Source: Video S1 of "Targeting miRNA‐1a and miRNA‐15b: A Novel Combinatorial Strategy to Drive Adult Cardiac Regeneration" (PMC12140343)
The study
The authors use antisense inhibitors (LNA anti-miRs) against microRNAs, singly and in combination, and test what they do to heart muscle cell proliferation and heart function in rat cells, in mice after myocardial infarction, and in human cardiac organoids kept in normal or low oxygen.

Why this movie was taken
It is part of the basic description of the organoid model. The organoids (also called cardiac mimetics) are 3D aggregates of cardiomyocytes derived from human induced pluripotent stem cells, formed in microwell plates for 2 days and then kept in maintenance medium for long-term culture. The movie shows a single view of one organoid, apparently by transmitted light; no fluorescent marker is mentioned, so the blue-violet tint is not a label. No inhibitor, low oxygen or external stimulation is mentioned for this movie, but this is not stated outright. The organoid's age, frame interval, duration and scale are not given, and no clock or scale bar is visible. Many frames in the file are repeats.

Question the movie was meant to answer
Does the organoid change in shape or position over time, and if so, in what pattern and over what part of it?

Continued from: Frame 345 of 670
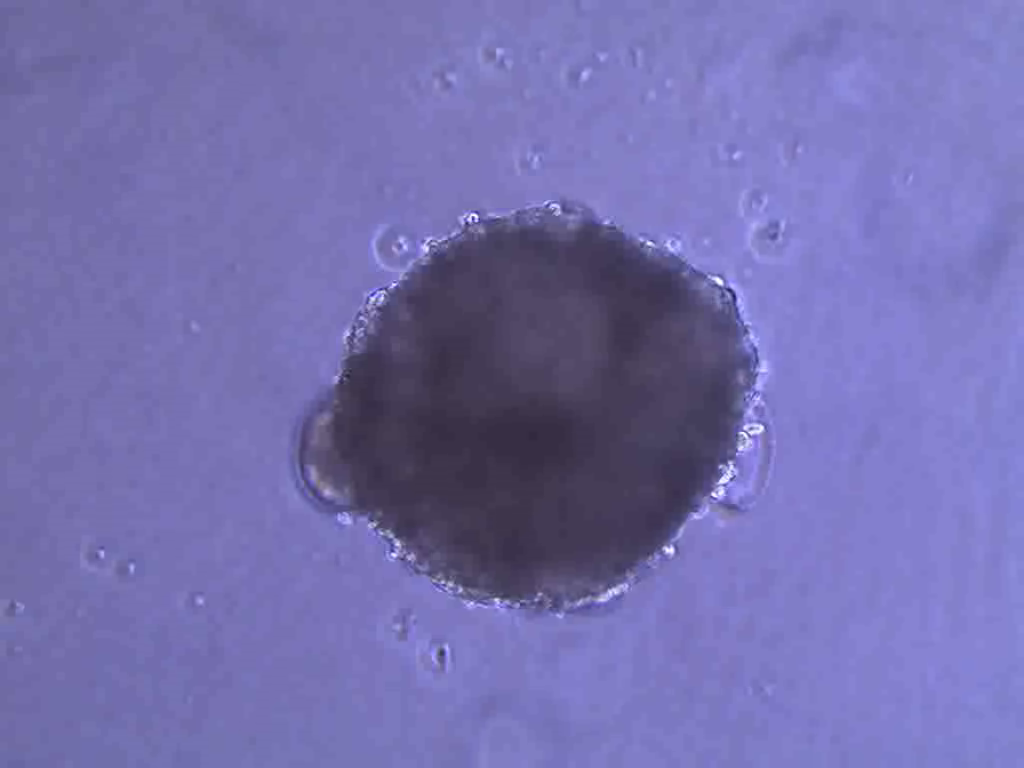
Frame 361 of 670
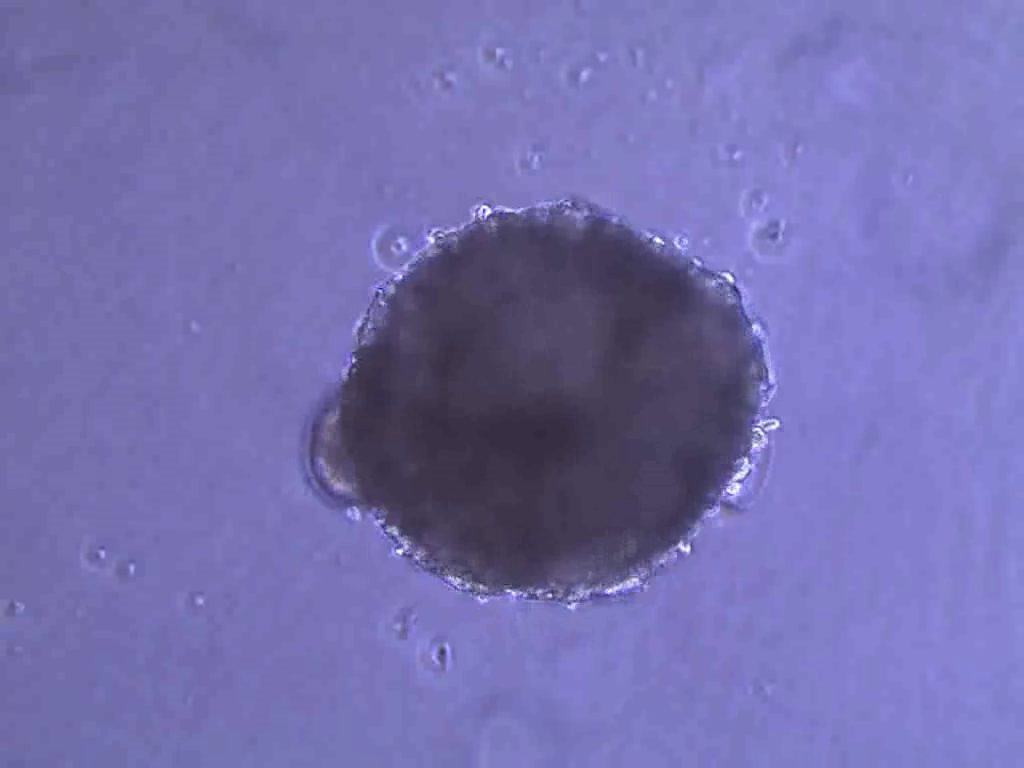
The organoid rests, then fires a fourth beat on schedule, most likely because pacemaker activity has again brought its coupled cardiomyocytes to threshold. The tissue stays still until about frame 353. Cells beside the thinner dome and along the upper margin then take the first clear step, and within about six more frames the whole margin has shifted toward the thinner dome, the lower border has lifted and the pale central patch has lost contrast. Such a steep rise fits calcium-induced calcium release recruiting cross-bridges across much of the muscle in quick succession.

Four onsets now lie close to 100 frames apart, which makes the regularity much firmer, although the missing time scale hides the true rate. The gradient also recurs: cells beside the thinner dome travel farthest and those on the lower flank near the opposite dome least, partly because that flank starts late.

The opposite dome rides with the muscle, whereas the thinner dome's outer edge barely moves as the margin advances over it. That dome is therefore probably weakly coupled to the muscle, perhaps stuck to the dish or soft enough to absorb the push.

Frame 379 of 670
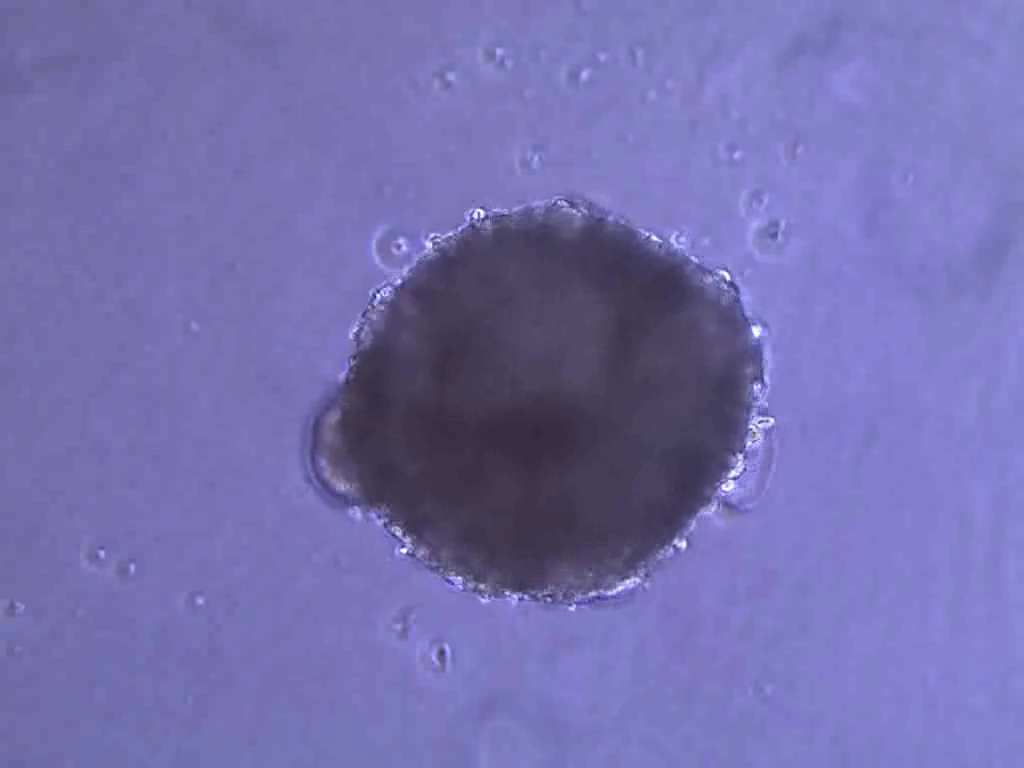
The organoid completes its fourth contraction and then begins to relax, probably as calcium clearance starts to outpace release and cross-bridges detach. For roughly the first half of the interval the upper margin stays close to its contracted position, while the lower border, the lower flank and the opposite dome are still advancing. The margin then draws back from the flank with the thinner dome, faster toward the end, uncovering more of that dome, while the free cells outside stay put. The return is still incomplete. A peak followed by accelerating recoil fits force that outlasts the rapid upstroke and then falls.

Cells beside the thinner dome and on the upper margin have gone farthest by the end. The opposite dome ends almost where it began, but only because it first moved inward and then back by about the same amount. This is the lag seen in every beat so far, so the ball is changing shape and not only sliding as a block. Excitation reaching that side later would explain it, as would a mechanical delay while it is dragged or rolled; motion alone cannot separate them.

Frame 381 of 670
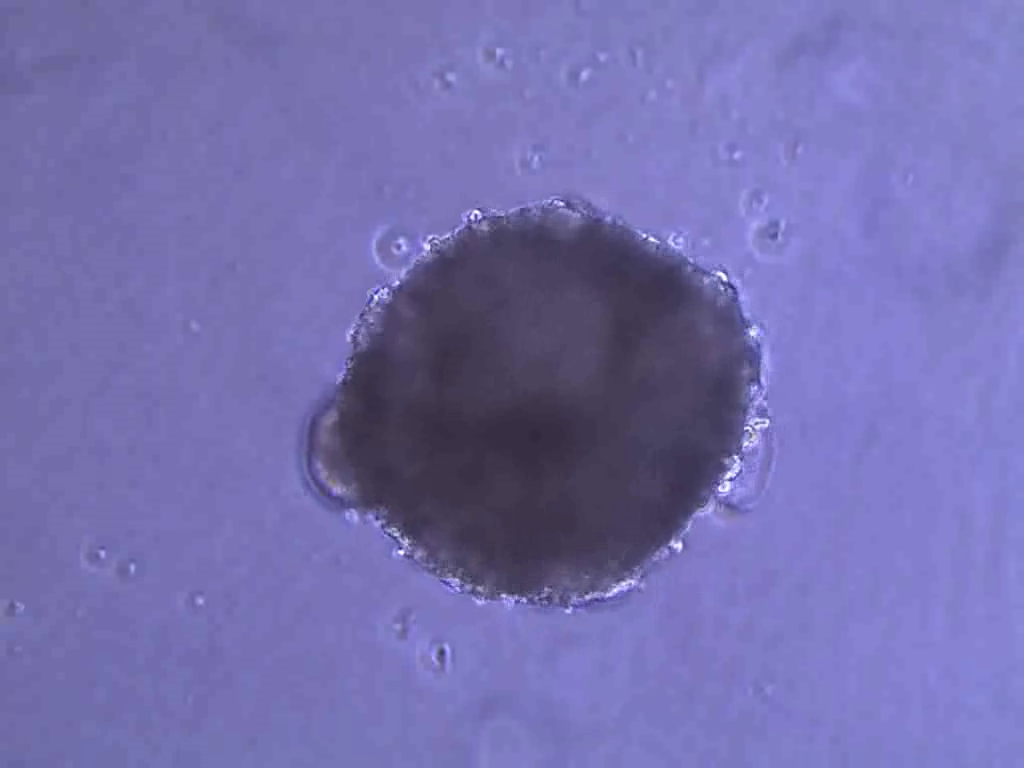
The organoid continues to relax from its fourth beat, and the recoil now involves the whole ball, as expected if cross-bridges are letting go across the tissue while stored elastic strain restores its shape. Refractile cells on every side move together away from the thinner dome and slightly downward, while the free cells stay put. Nearly all of this happens in one step, with little further change afterward, which probably reflects a repeated frame rather than a pause in the muscle.

The opposite dome and the lower flank beside it, which lagged in my last note, now move outward at least as far as the upper margin, so that side is catching up in its own recoil. That could reflect later relaxation, friction with the dish or slack being taken up. The broadly shared shift suggests rocking or sliding more than reshaping in this step. The thinner dome's outer edge again hardly moves as the margin uncovers it, supporting its weak coupling to the muscle.

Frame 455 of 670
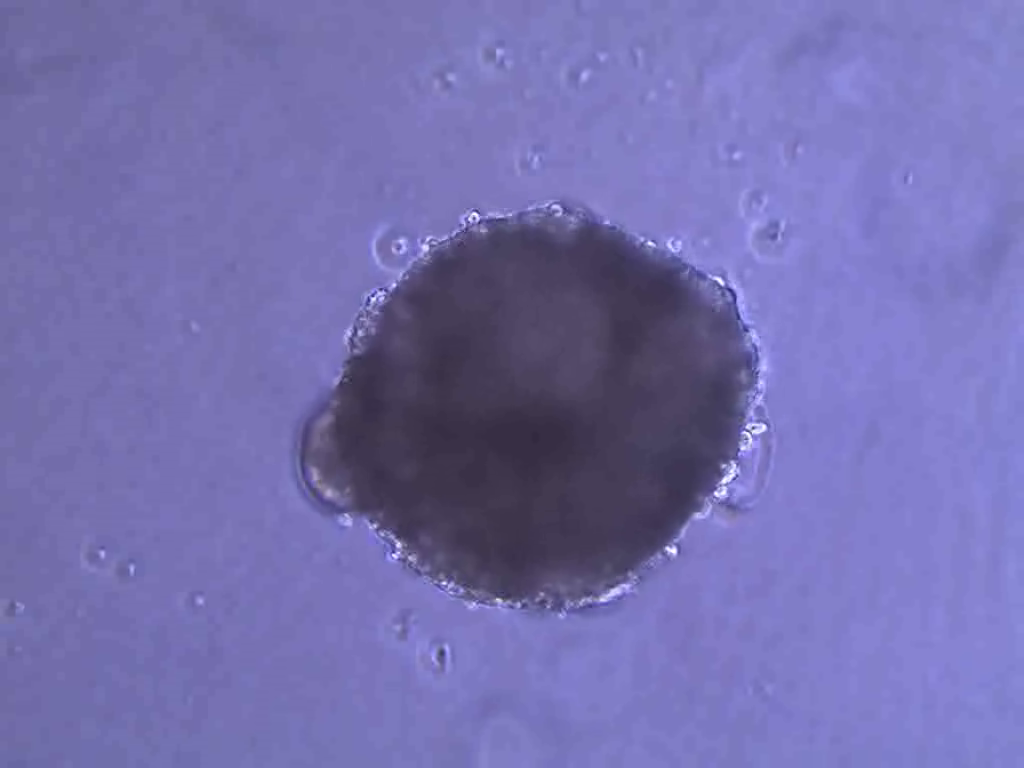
The organoid completes its fourth relaxation and rests, probably because SERCA and the sodium-calcium exchanger have lowered cytosolic calcium enough for most cross-bridges to stay detached, and in the last frame its fifth beat begins. The remaining recoil comes early: the margin draws farther from the thinner dome, the upper border settles and the pale central patch regains contrast. The tissue then holds still until about frame 453. By 455 the upper margin and the cells beside the thinner dome have made a small step toward that dome, while the lower border and the lower flank near the opposite dome have hardly moved.

The opposite dome, the lower border and the nearby flank move outward farthest in this last phase, after lagging when the recoil began. The gradient across the ball is therefore at least partly a difference in timing, and the new beat starts from the same leading side. Slower calcium clearance on the trailing side could explain its late recoil, but so could friction with the dish or the ball rolling back.

Four beats have now ended in a similar relaxed shape, with no sign of residual contracture.

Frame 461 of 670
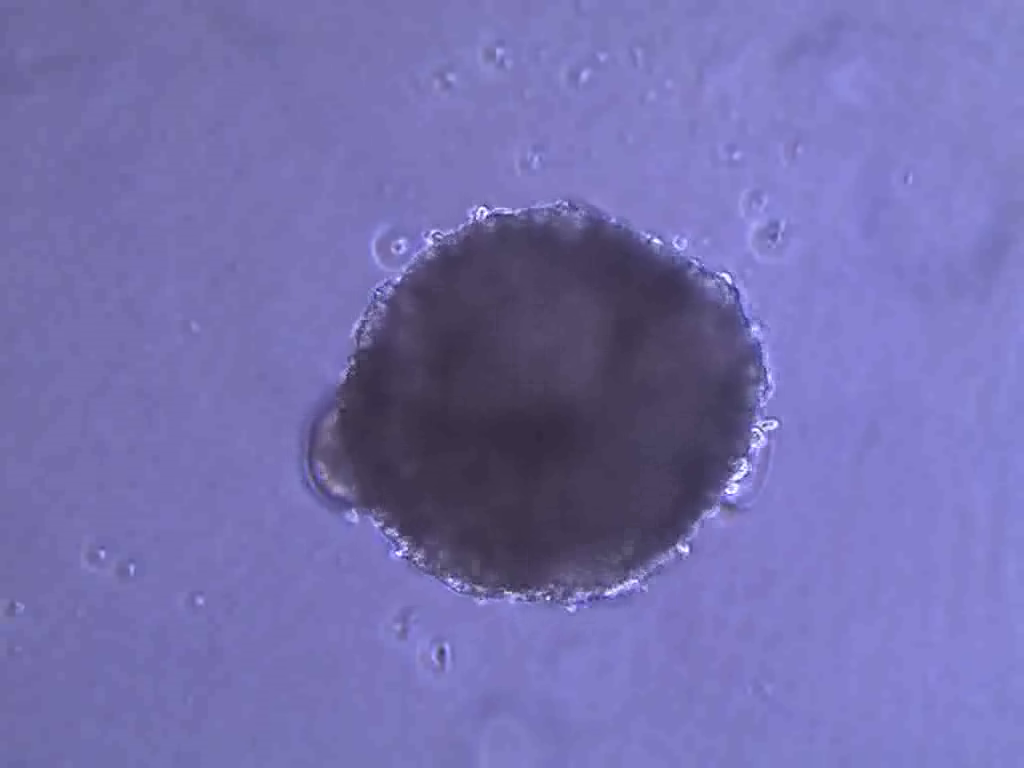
The organoid's fifth beat gathers force when the earlier spacing predicted, most likely because its pacemaker activity has again triggered a shared action potential and calcium release. After the small first shift, the margin makes its largest move toward the thinner dome in the next step, then slightly less in the following one. This brief acceleration fits calcium-induced calcium release engaging many cross-bridges within a short window. All sides join in, the trailing flank near the opposite dome last, and the free cells stay put, so wide coupling remains likely, though rocking of less active tissue is not excluded.

Cells beside the thinner dome again travel farthest and those on the lower flank near the opposite dome among the least. The shoulder above the thinner dome also moves little. As the lower border lifts and the pale central patch fades, the margin loses some of its angles, while the body as a whole becomes slightly longer toward the thinner dome rather than simply rounder.

Five onsets about 100 frames apart make steady beating the strongest reading. With the authors' caption calling the contraction spontaneous, an internal pacemaker is the natural source, but the missing time scale still withholds a rate.

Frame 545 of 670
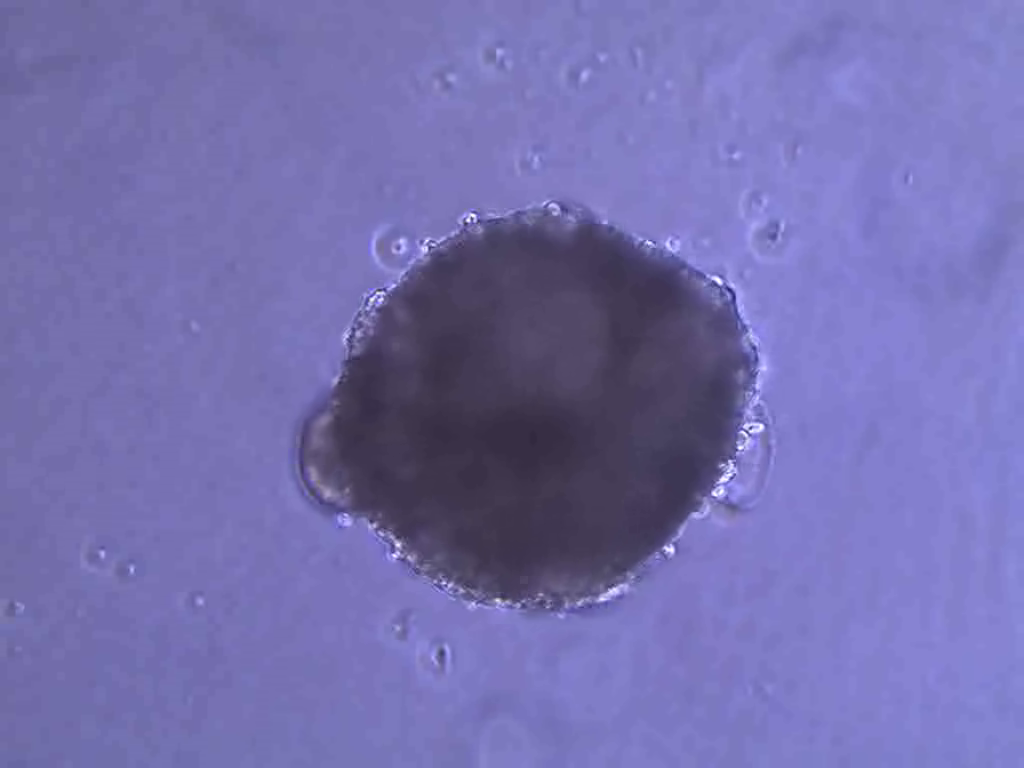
The organoid completes its fifth contraction, relaxes and rests, most likely as SERCA and the sodium-calcium exchanger clear cytosolic calcium and the strained tissue springs back. Its margin first advances farther, most on the lower border and the side of the opposite dome, which finish contracting last. It then makes most of its return from the thinner dome in one phase, with a smaller remainder before it holds still. The pale central patch regains contrast, and no sixth beat appears.

Cells beside the thinner dome and the lower border recoil farthest, while the shoulder above the thinner dome moves about half as far, so the outline becomes angular again. The opposite dome and its neighbouring flank begin and finish their return late, as after every earlier beat, though slower relaxation there cannot be separated from late activation, friction or rolling.

Contraction and most of the recoil together take somewhat under half of each cycle, and quiet creep and rest the remainder. The repeated frames are spread evenly, so this proportion should hold in real time. A long diastole would give calcium time to fall fully, consistent with five returns to a similar shape. The next onset is due shortly.

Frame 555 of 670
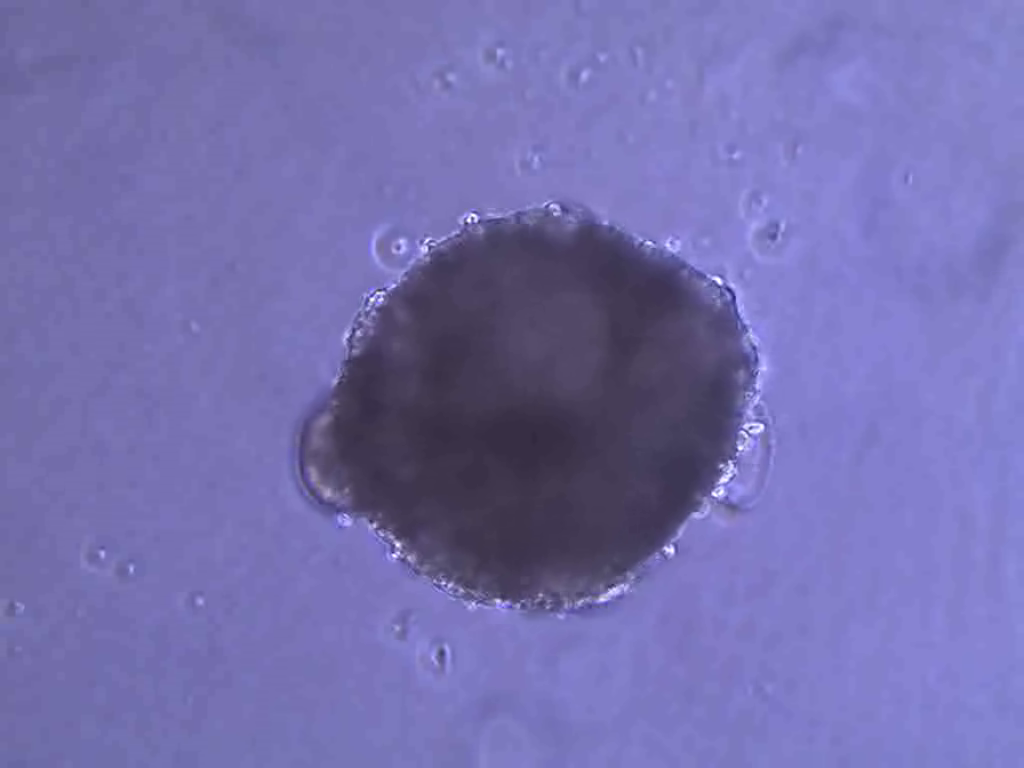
The organoid stays at rest through this interval, presumably late in its fifth diastole, with cytosolic calcium low and most cross-bridges detached. Its margin, both domes and the pale central patch hold their places, and any difference is no larger than the flicker between neighbouring frames. The sixth beat has therefore not begun. That is no sign of a missed beat: earlier contractions began within about two frames of 55, 157, 255, 355 and 455, so an unmoved margin at 555 still fits the spacing of about 100 frames.

The absence of further creep also suggests that elastic and viscous recoil is finished, leaving a stable relaxed shape from which the next shortening would start. In immature cardiomyocytes, pacemaker current and spontaneous calcium release from the sarcoplasmic reticulum can depolarise the membrane during such a pause without producing visible force, so any approach to threshold here remains inferred.

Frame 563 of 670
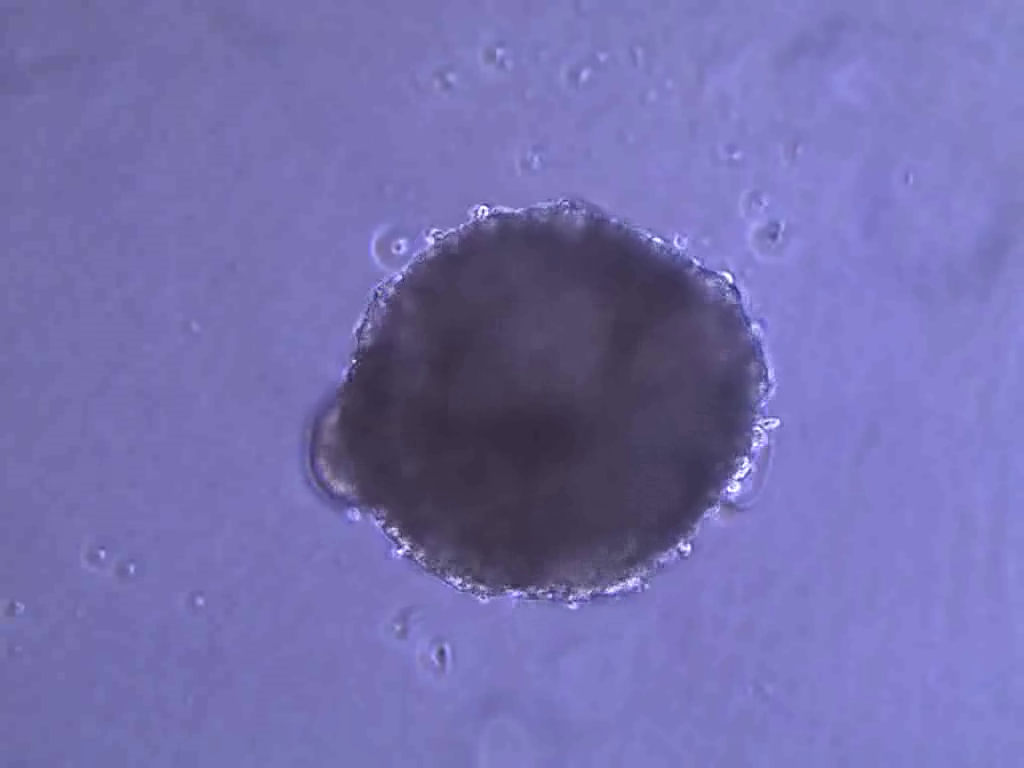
The organoid fires its sixth beat immediately after the rest I described, probably as another shared action potential triggers calcium release and sarcomere shortening. The margin moves toward the thinner dome in three roughly similar steps, with a still stretch between the first two that is probably repeated frames rather than a pause in force development. The free cells stay put, and because the last step is still clear, contraction may not have peaked.

Cells beside and below the thinner dome travel farthest, the shoulder above it about half as far, and those on the lower flank near the opposite dome least, as in the early part of each beat before that flank catches up. As the lower border lifts and the pale central patch fades, the margin smooths again. The cells now overlap a thinner dome whose outer edge hardly moves, again suggesting weak coupling to the muscle.

Six onsets, spaced 99 to 101 frames apart and along one path, fit a stable dominant pacemaker with wide coupling, in line with the authors' description of spontaneous contraction. Passive rocking of less active tissue remains possible.

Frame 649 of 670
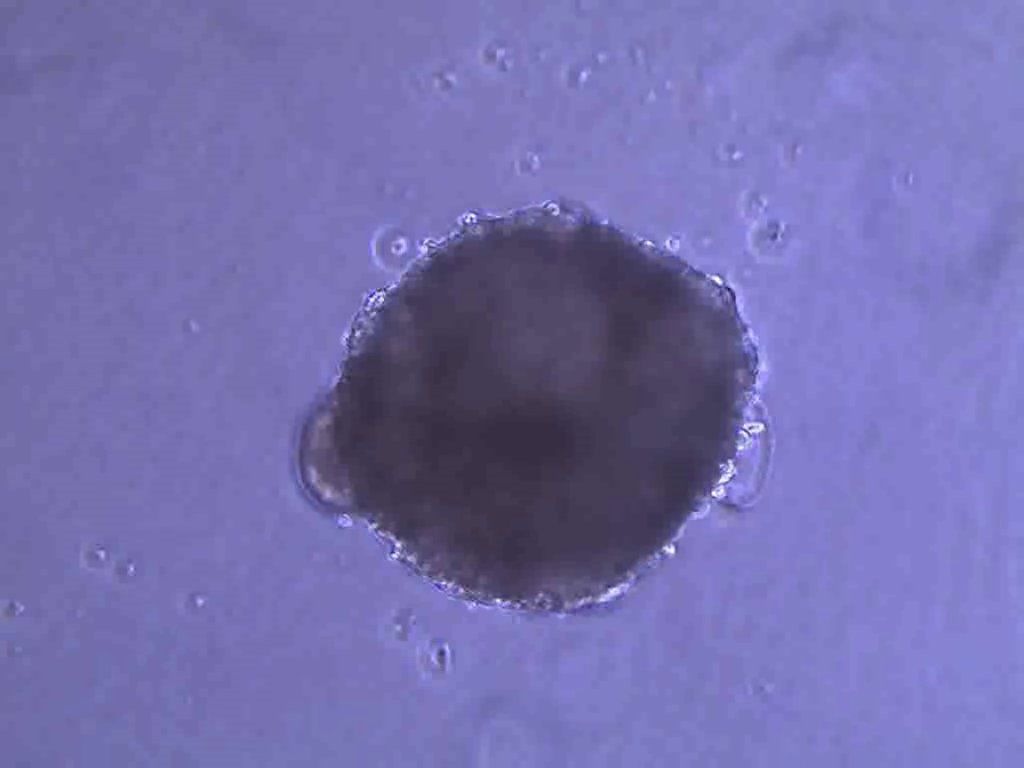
The organoid completes its sixth contraction, relaxes and rests, probably as SERCA and the sodium-calcium exchanger lower cytosolic calcium and the strained tissue springs back. The upper margin at first stays close to its contracted position while the lower border and the side of the opposite dome advance a little farther. The tissue then makes most of its return in one phase, with a small remainder before it holds still and no seventh beat appears. The pale central patch regains contrast, and the margin flattens again beside the shoulder above the thinner dome.

Cells beside and below the thinner dome recoil far, and that dome's outer edge stays put as they uncover it. The opposite dome makes most of its outward return in the main recoil, but it and above all the lower flank beside it still turn back a few frames after the upper margin. This order has now held in six beats. So repeatable a lag suits a built-in cause, such as later activation, slower relaxation or a fixed mechanical linkage, better than variable friction.

Six recoils to a similar relaxed shape give no sign of contracture or fading. With the established spacing, another onset is due just before the movie ends.

